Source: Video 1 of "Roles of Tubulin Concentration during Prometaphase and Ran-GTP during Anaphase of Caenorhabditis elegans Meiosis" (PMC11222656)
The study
The authors ask how the oocyte meiotic spindle, which has no centrosomes, is built and works in the worm C. elegans. They use auxin to degrade degron-tagged regulators of the small GTPase Ran (RAN-3, the Ran-GEF, and RAN-2, the Ran-GAP) and film meiosis in living worms.

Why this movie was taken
It is the control for the depletion movies. The frames are labelled "WT, 4hr Auxin": the worm carries TIR1, which drives auxin-induced degradation, but apparently no degron-tagged protein, and had 4 h of auxin. One panel, probably a single focal plane filmed in utero in an anaesthetised worm on a spinning disk confocal. Green is GFP::tubulin (microtubules and free tubulin); magenta is mCherry::histone H2b (chromosomes). Scale bar 5 µm. There are 29 frames. The printed clock runs from -420 to -392 sec, about 1 s per frame, but the methods give 30 s between images for meiosis movies, so the clock may not show real time; its zero point is not explained.

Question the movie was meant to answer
What do the spindle and chromosomes look like, and how do they change, during meiosis I in a control worm given auxin?

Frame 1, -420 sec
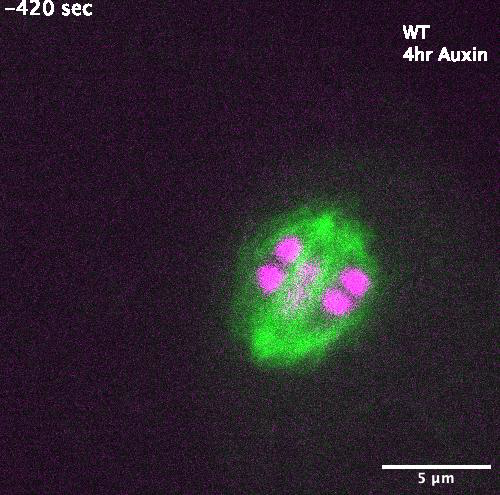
A *C. elegans* oocyte in meiosis I must send half of each homologous pair into a polar body, using a spindle built without centrosomes. From other work, microtubules form near the chromatin and are then sorted by motors and crosslinkers into two poles. Six bivalents (homologs joined by a crossover) line up between the poles until separase cuts the cohesin holding the homologs together. RAN-3 on chromatin loads Ran with GTP and RAN-2 promotes its hydrolysis in the cytoplasm, so RanGTP could mark where spindle factors act and perhaps where tubulin accumulates. With no degron target apparently present, this oocyte should show how meiosis runs under TIR1 and auxin alone.

The spindle is already bipolar, probably in metaphase I. GFP::tubulin is densest at two opposite broad poles, about 7 µm apart. Faint cytoplasmic tubulin spreads from only one side of the spindle and ends just beyond the other, so the spindle probably already lies near the cortex at one end of the oocyte. H2b marks two sharp pairs of lobes, each probably one bivalent with its homologs facing opposite poles. Fainter chromatin between them is likely another bivalent out of focus, so the six cannot be counted here. The lobes remain closely paired near mid-spindle, which argues against anaphase having begun.

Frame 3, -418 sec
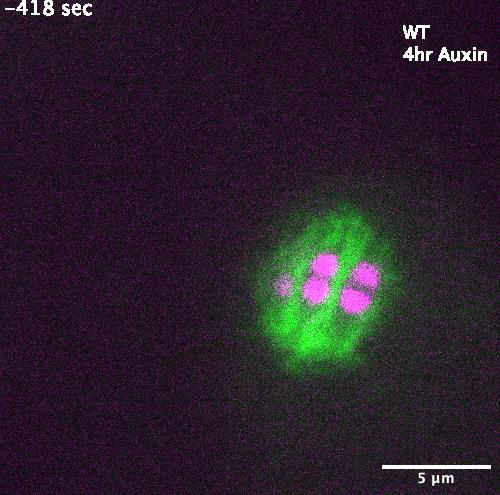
The spindle is holding metaphase I, with its homologs still joined. The central bivalent, which was blurred before, has come into focus as two lobes about 1.2 µm apart, supporting the earlier guess that it was a bivalent. The bivalent on the far flank has meanwhile faded to a single dim spot. One bivalent sharpening while its neighbour dims suggests that the spindle rolled or shifted through the focal plane, not that chromatin was lost or moved poleward.

The bivalent that stays in view has turned to lie nearly parallel to the central one and closer to the pole-to-pole axis, although the tilt of the whole spindle could explain part of this. GFP::tubulin now resolves as bundles running past and between the bivalents. In other work on *C. elegans* oocytes, such lateral bundles flank the chromosomes and help align them. Neither the lobe spacing nor the roughly 7 µm spindle length shows the change expected of anaphase.

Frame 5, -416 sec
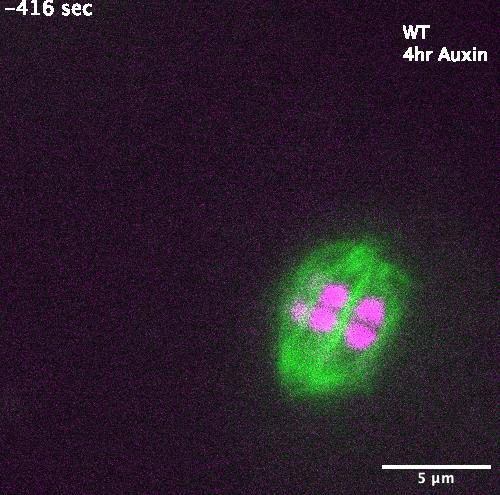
The oocyte remains in metaphase I, with its bivalents still held together while the spindle moves as a unit. Homolog lobes in the two sharp bivalents stay about 1.2 µm apart and the spindle about 7 µm long, so neither chromosome separation nor spindle elongation has begun. Both bivalents and the tubulin around them have shifted together by about 1.5 µm. The faint edge of the oocyte's tubulin-containing cytoplasm shifts the same way by a similar amount, so the whole oocyte or worm has probably moved. The spindle already lies near this edge, which leaves little reason to invoke the kinesin-1-dependent transport that brings meiotic spindles to the cortex in other *C. elegans* work.

On the far flank, a second faint H2b patch has appeared poleward of the dim spot, aligned roughly parallel to the sharp bivalents. These are probably the two homologs of a third bivalent partly back in focus, supporting the earlier idea that it had not been lost. A tubulin bundle still runs between the two sharp bivalents, consistent with lateral microtubule contacts.

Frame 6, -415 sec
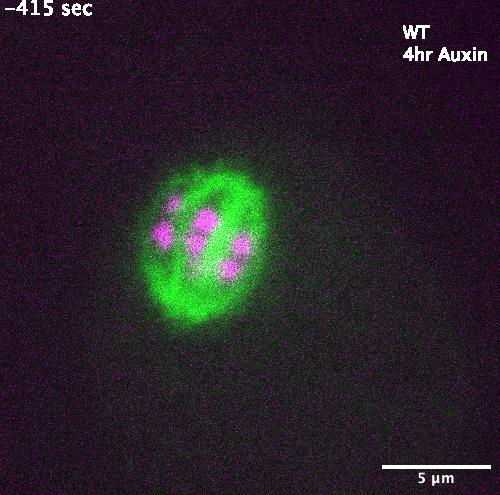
The metaphase spindle stays intact, at about the same length and orientation, while the whole oocyte shifts in the field. The spindle is displaced about 7 µm, mostly sideways to its pole-to-pole axis, but the edge of the cytoplasmic tubulin moves with it by a similar amount and the spindle keeps its place near the cortex. The jump is therefore movement of the oocyte or worm, or recentring of the view, and says nothing about kinesin-1 transport or streaming inside the oocyte.

The far-flank H2b spots have sharpened into two aligned lobes, strengthening the case for a third bivalent, while the opposite bivalent has dimmed. This again suggests that the spindle rolled or shifted in focus. Fainter chromatin beside the central pair may belong to a fourth bivalent. Lobes in the central and dimmed bivalents remain about 1.2 µm apart; the third pair's 1.5 µm could reflect its tilt, so anaphase is not evident. Brighter polar GFP::tubulin may likewise reflect the new focal plane rather than added microtubules.

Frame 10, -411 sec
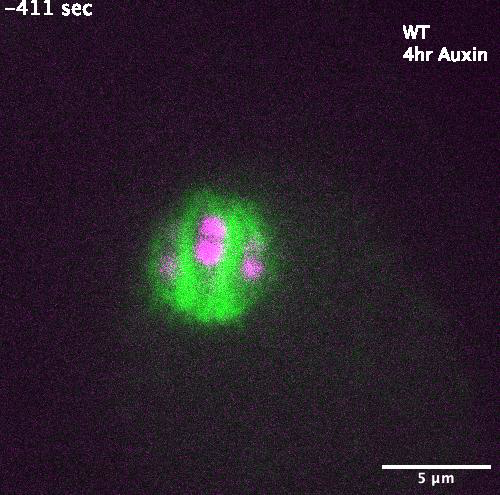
The metaphase spindle is turning toward the cortex and may be starting to shorten. Its axis, and the bivalents with it, swing by roughly 20° while the oocyte's outline keeps its orientation, so the spindle turns inside the oocyte. The turn brings its oblique axis closer to perpendicular to the nearby oocyte edge, the orientation needed to place one homolog set in a polar body. Its pole-to-pole extent meanwhile falls steadily from about 7.5 to 6 µm with little change in width. In other *C. elegans* work, APC/C activity triggers spindle shortening before anaphase, and dynein rotates one pole toward the cortex. If frames are 30 s apart, about two minutes have passed, a plausible pace for shortening. However, tubulin has dimmed at one pole while the other stays dense, so tilt out of focus could explain some of the change.

The homologs remain joined: the central bivalent's lobes are still about 1.2 µm apart, which argues against tilt alone as well as against anaphase. The third bivalent brightened and then faded, and the opposite one dimmed further, consistent with continued rolling. GFP::tubulin bundles run along both sides of the central bivalent, supporting lateral contact.

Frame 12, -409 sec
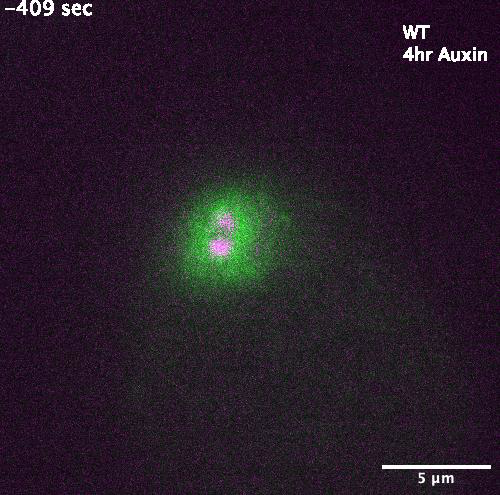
The metaphase spindle is probably slipping out of the focal plane rather than coming apart. The flanking bivalents fade first, then the central one dims and looks smaller, while GFP::tubulin loses brightness and its bundles blur. Chromatin should not vanish at this stage, so joint loss of H2b and tubulin suggests that the optical section now grazes the spindle's edge. The central bivalent outlasting its neighbours would fit bivalents spread around the spindle's cross-section, as in other *C. elegans* work, with this one nearest the edge being viewed.

Spindle length falls to about 5 µm, but width also drops from roughly 5.5 to 4 µm. That weakens my earlier suggestion of shortening, although real shortening or some microtubule loss could be hidden beneath the focus change. The remaining homologs stay about 1.2 µm apart, so the clearer gap as they dim is not evidence of anaphase. One homolog is fainter than its partner, probably because the bivalent is tilted.

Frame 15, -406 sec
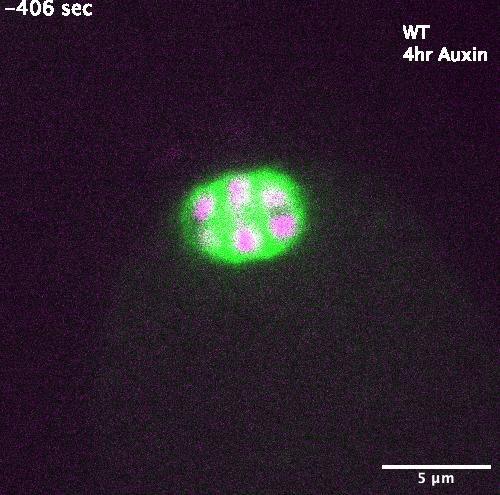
The spindle has probably shortened and may be entering anaphase I. After two more dim frames it returns abruptly to focus, only about 4.4 µm along the former pole-to-pole axis but 5.8 µm wide. Recovery of width without length restores my earlier case for shortening, which I had weakened when both dimensions fell. The sudden tubulin brightness is mostly refocusing, since the oocyte's outline widens and sharpens in the same frame, although packing into a shorter spindle could contribute.

H2b marks six lobes, apparently three homolog pairs. The central pair is now about 2.2 µm apart, with a faint chromatin trail between its lobes, as if cohesin is being cut. The flanking pairs remain 1.4–1.5 µm apart, so separation is uneven or their tilt differs. Alternatively, the spindle has tipped toward an end-on view and the lobes are six separate bivalents; the oval outline and aligned pairs favour a side view.

The separation axis now points almost straight at the nearby edge of the oocyte's cytoplasm, as expected once the spindle has rotated to place one homolog set where a polar body could form.

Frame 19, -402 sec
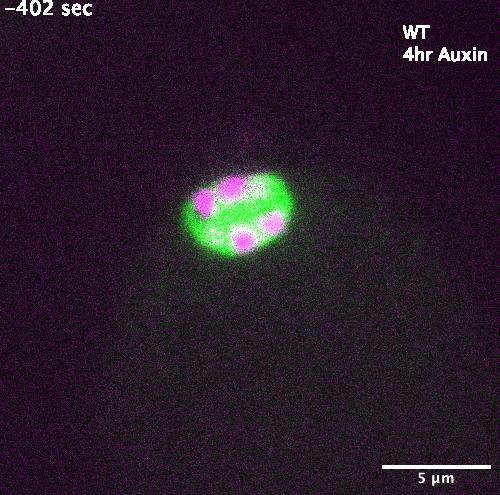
The oocyte is now most likely in anaphase I, with its homologs moving apart as two sets while the spindle keeps contracting. H2b forms two nearly parallel rows, each with two sharp lobes and a faint one. The central homologs are about 2.5 µm apart and the flanking pairs about 1.6–1.8 µm. The chromatin trail between the central homologs persists for two frames and then disappears, as expected if their last links have been released, although a bivalent leaving focus could also explain it.

The spindle shortens to about 3.6 µm along the separation axis, so the homologs now lie at its edges with little GFP::tubulin beyond them. Reaching the poles of a shrinking spindle is the pattern of anaphase A. In other *C. elegans* work, kinetochore-dependent pulling stretches and separates the homologs at this stage, and pushing from between them follows in anaphase B (PMC10775986). Tubulin already forms a distinct band between the rows, matching the shift of microtubule density from poles to midzone seen at this transition (PMC8225387). This pattern makes the end-on view I raised unlikely.

One row faces the cortex, so its homologs are likely destined for the polar body.

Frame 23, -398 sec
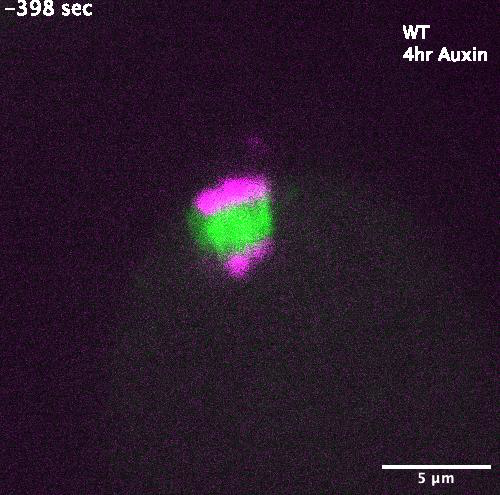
The oocyte has moved into mid-anaphase I, and microtubules between the homologs are probably driving them apart. The central separation barely changes at first, then grows steadily from about 2.5 to 3.4 µm. The cortical set stays almost in place while its partner moves about 1 µm into the cytoplasm, consistent with the outer set being held at the cortex as the midzone lengthens. If frames are 30 s apart, the sets separate at roughly 0.5 µm/min, a believable anaphase pace.

GFP::tubulin disappears from around and beyond the chromosomes and concentrates in the space between them. The spindle narrows from about 5 to 3.6 µm as the cortical homologs close into a nearly continuous plate. In other *C. elegans* work, elongation of this central spindle, with microtubule growth supported by CLS-2/CLASP, pushes chromosomes apart after the poles disassemble. The absence of polar tubulin argues against outward pulling by polar microtubules. The inner set dims at the end, probably by leaving focus.

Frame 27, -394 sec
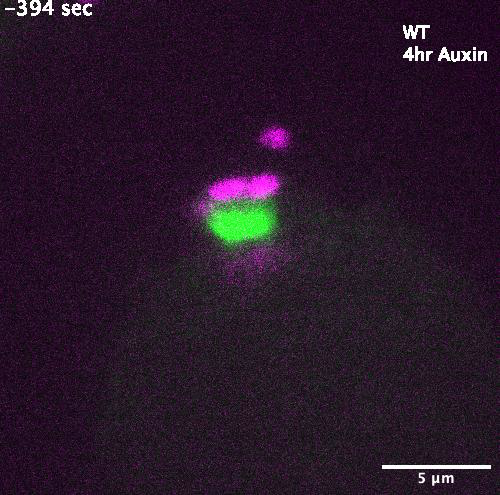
Anaphase I continues, with the central spindle pushing the homolog sets further apart while the outer set stays at the cortex. Their separation grows from about 3.4 to 4.1 µm and then levels off, as the inner set moves almost 1 µm into the cytoplasm. The midzone lengthens from roughly 2 to 3 µm and briefly resolves into two GFP::tubulin bundles. This parallel growth supports pushing from between the chromosomes.

The oocyte surface is probably starting to fold in for polar body formation. The edge of the cytoplasmic tubulin recedes by about 1–2 µm on both sides of the spindle, leaving the outer set standing at or beyond it. In other *C. elegans* work, the contractile ring forms around the spindle and ingresses past the outer chromosomes before constricting (PMC7571700). The membrane is not labelled, and a shift in focus could account for part of this.

At the end, the midzone appears only about 2 µm long while the inner homologs blur. Since the outer set stays sharp, the inner end has probably tilted out of focus. The midzone's width stays near 3 µm, so there is no sign yet of a ring pinching it.

A compact H2b spot sharpens about 2 µm outside the outer set. It is probably sperm chromatin: it is only about 0.9 µm across, far smaller than a whole homolog set, and similar spots cluster outside the oocytes in this study's other recordings.

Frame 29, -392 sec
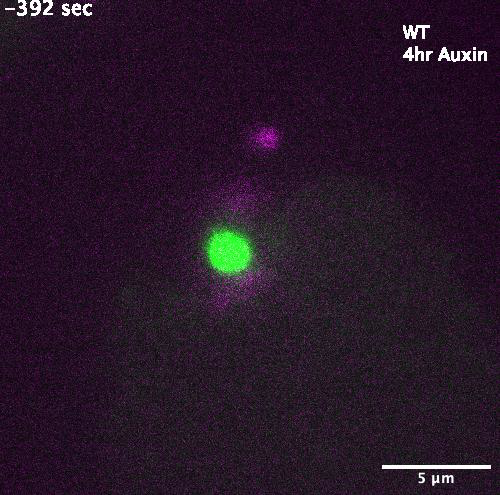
The oocyte is in late anaphase I, and polar body cytokinesis has probably begun. The edge of the cytoplasmic tubulin is now notched at the spindle: the midzone sits in the notch with cytoplasm standing about 3 µm further out on one side, and the outer homologs lie beyond its floor. This fits a surface fold closing behind the chromosomes to be discarded. The midzone narrows from about 3.1 to 2.7 to 2.1 µm, ending as a dense, round mass of GFP::tubulin, as if its microtubules are being gathered together. In other *C. elegans* work, an actomyosin ring constricts between the two chromosome sets (PMC7571700). Neither ring nor membrane is labelled here, and tilt of the spindle or a shifting focal plane could also narrow and round the profile.

Both homolog sets blur, so the section has moved off them, but they still flank the midzone about 3–3.5 µm apart. That is less than before, more likely because the axis has tilted than because the sets have come back together. The midzone has shifted about 1.3 µm inward, leaving a gap below the outer set, perhaps as its outer microtubules are lost.

The movie ends before extrusion is complete, but this control shortened its spindle and separated its homologs with auxin present.

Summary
The *C. elegans* oocyte uses a spindle without centrosomes to separate joined homologs and prepare one set for a polar body. From about -420 to -415 sec, a bipolar spindle about 7 µm long lay near the cortex at one end of the oocyte, holding paired homolog lobes about 1.2 µm apart, with tubulin dense at broad poles and bundles beside the bivalents. Its large shifts in these frames were movements of the whole oocyte or the view. Between -415 and -406 it turned from oblique to nearly perpendicular to the oocyte edge and probably shortened to about 4.4 µm, partly hidden by loss of focus around -409, and the central homologs began to part. By -402 two chromosome rows had reached the ends of a still shorter spindle, as in anaphase A, flanking a tubulin band with little polar tubulin left. From -402 to -395 the sets separated from about 2.5 to 4.1 µm, mainly by inward movement of the inner set, as the midzone lengthened, as in anaphase B. By -392 the midzone had become a compact mass in a notch of the oocyte edge. In other work, kinetochore-dependent pulling and then midzone pushing (PMC10775986), followed by an actomyosin ring (PMC7571700), explain this sequence. If frames are 30 s apart, the movie covers about 14 minutes. Anaphase B lasts roughly 250 s in other control oocytes (PMC10775986), which fits that interval and not 1 s.

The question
Partly answered, though the main sequence is clear. This control oocyte held a bipolar metaphase spindle with paired homologs (-420, -415), turned and shortened it, lost polar tubulin and separated two chromosome sets across a tubulin-rich midzone (-402, -398) that finally compacted as the oocyte edge folded in (-394, -392). TIR1 and auxin therefore did not prevent this oocyte from aligning or separating its homologs. The movie does not show spindle assembly, completed extrusion or all six bivalents. The focus loss near -409 obscures anaphase onset and the end of the rotation, and the uncertain clock prevents firm rates. One oocyte without a no-auxin comparison cannot exclude subtle effects.

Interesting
1. Tubulin leaves the poles while a dense midzone forms between the homologs (-402 to -398). Midzone microtubules could be spared from disassembly or newly made there. The redistribution is fairly certain, its source unknown. Tomography and modelling in other oocytes favour changed nucleation and turnover (PMC8225387). Metaphase tubulin there recovers from bleaching in about 5 s, so photobleaching poles and midzone, with and without CLS-2, would need imaging every second.

2. The outer set stays nearly still while the inner set moves into the cytoplasm (-402 to -395), suggesting cortical anchoring against midzone pushing. I am moderately sure of the asymmetry, since focus drifts and the membrane is unlabelled. A membrane marker, z-stacks and laser cutting of the midzone would test it.

3. The oocyte edge recedes beside the outer set while the midzone is still about 3 µm wide (-394), and only then does the midzone narrow (-393 to -392). This suggests that the surface folds in past the outer chromosomes before anything squeezes the midzone. I am moderately sure of the fold and unsure of the order, because focus shifts in the same frames. Membrane and myosin markers with z-stacks would settle it.

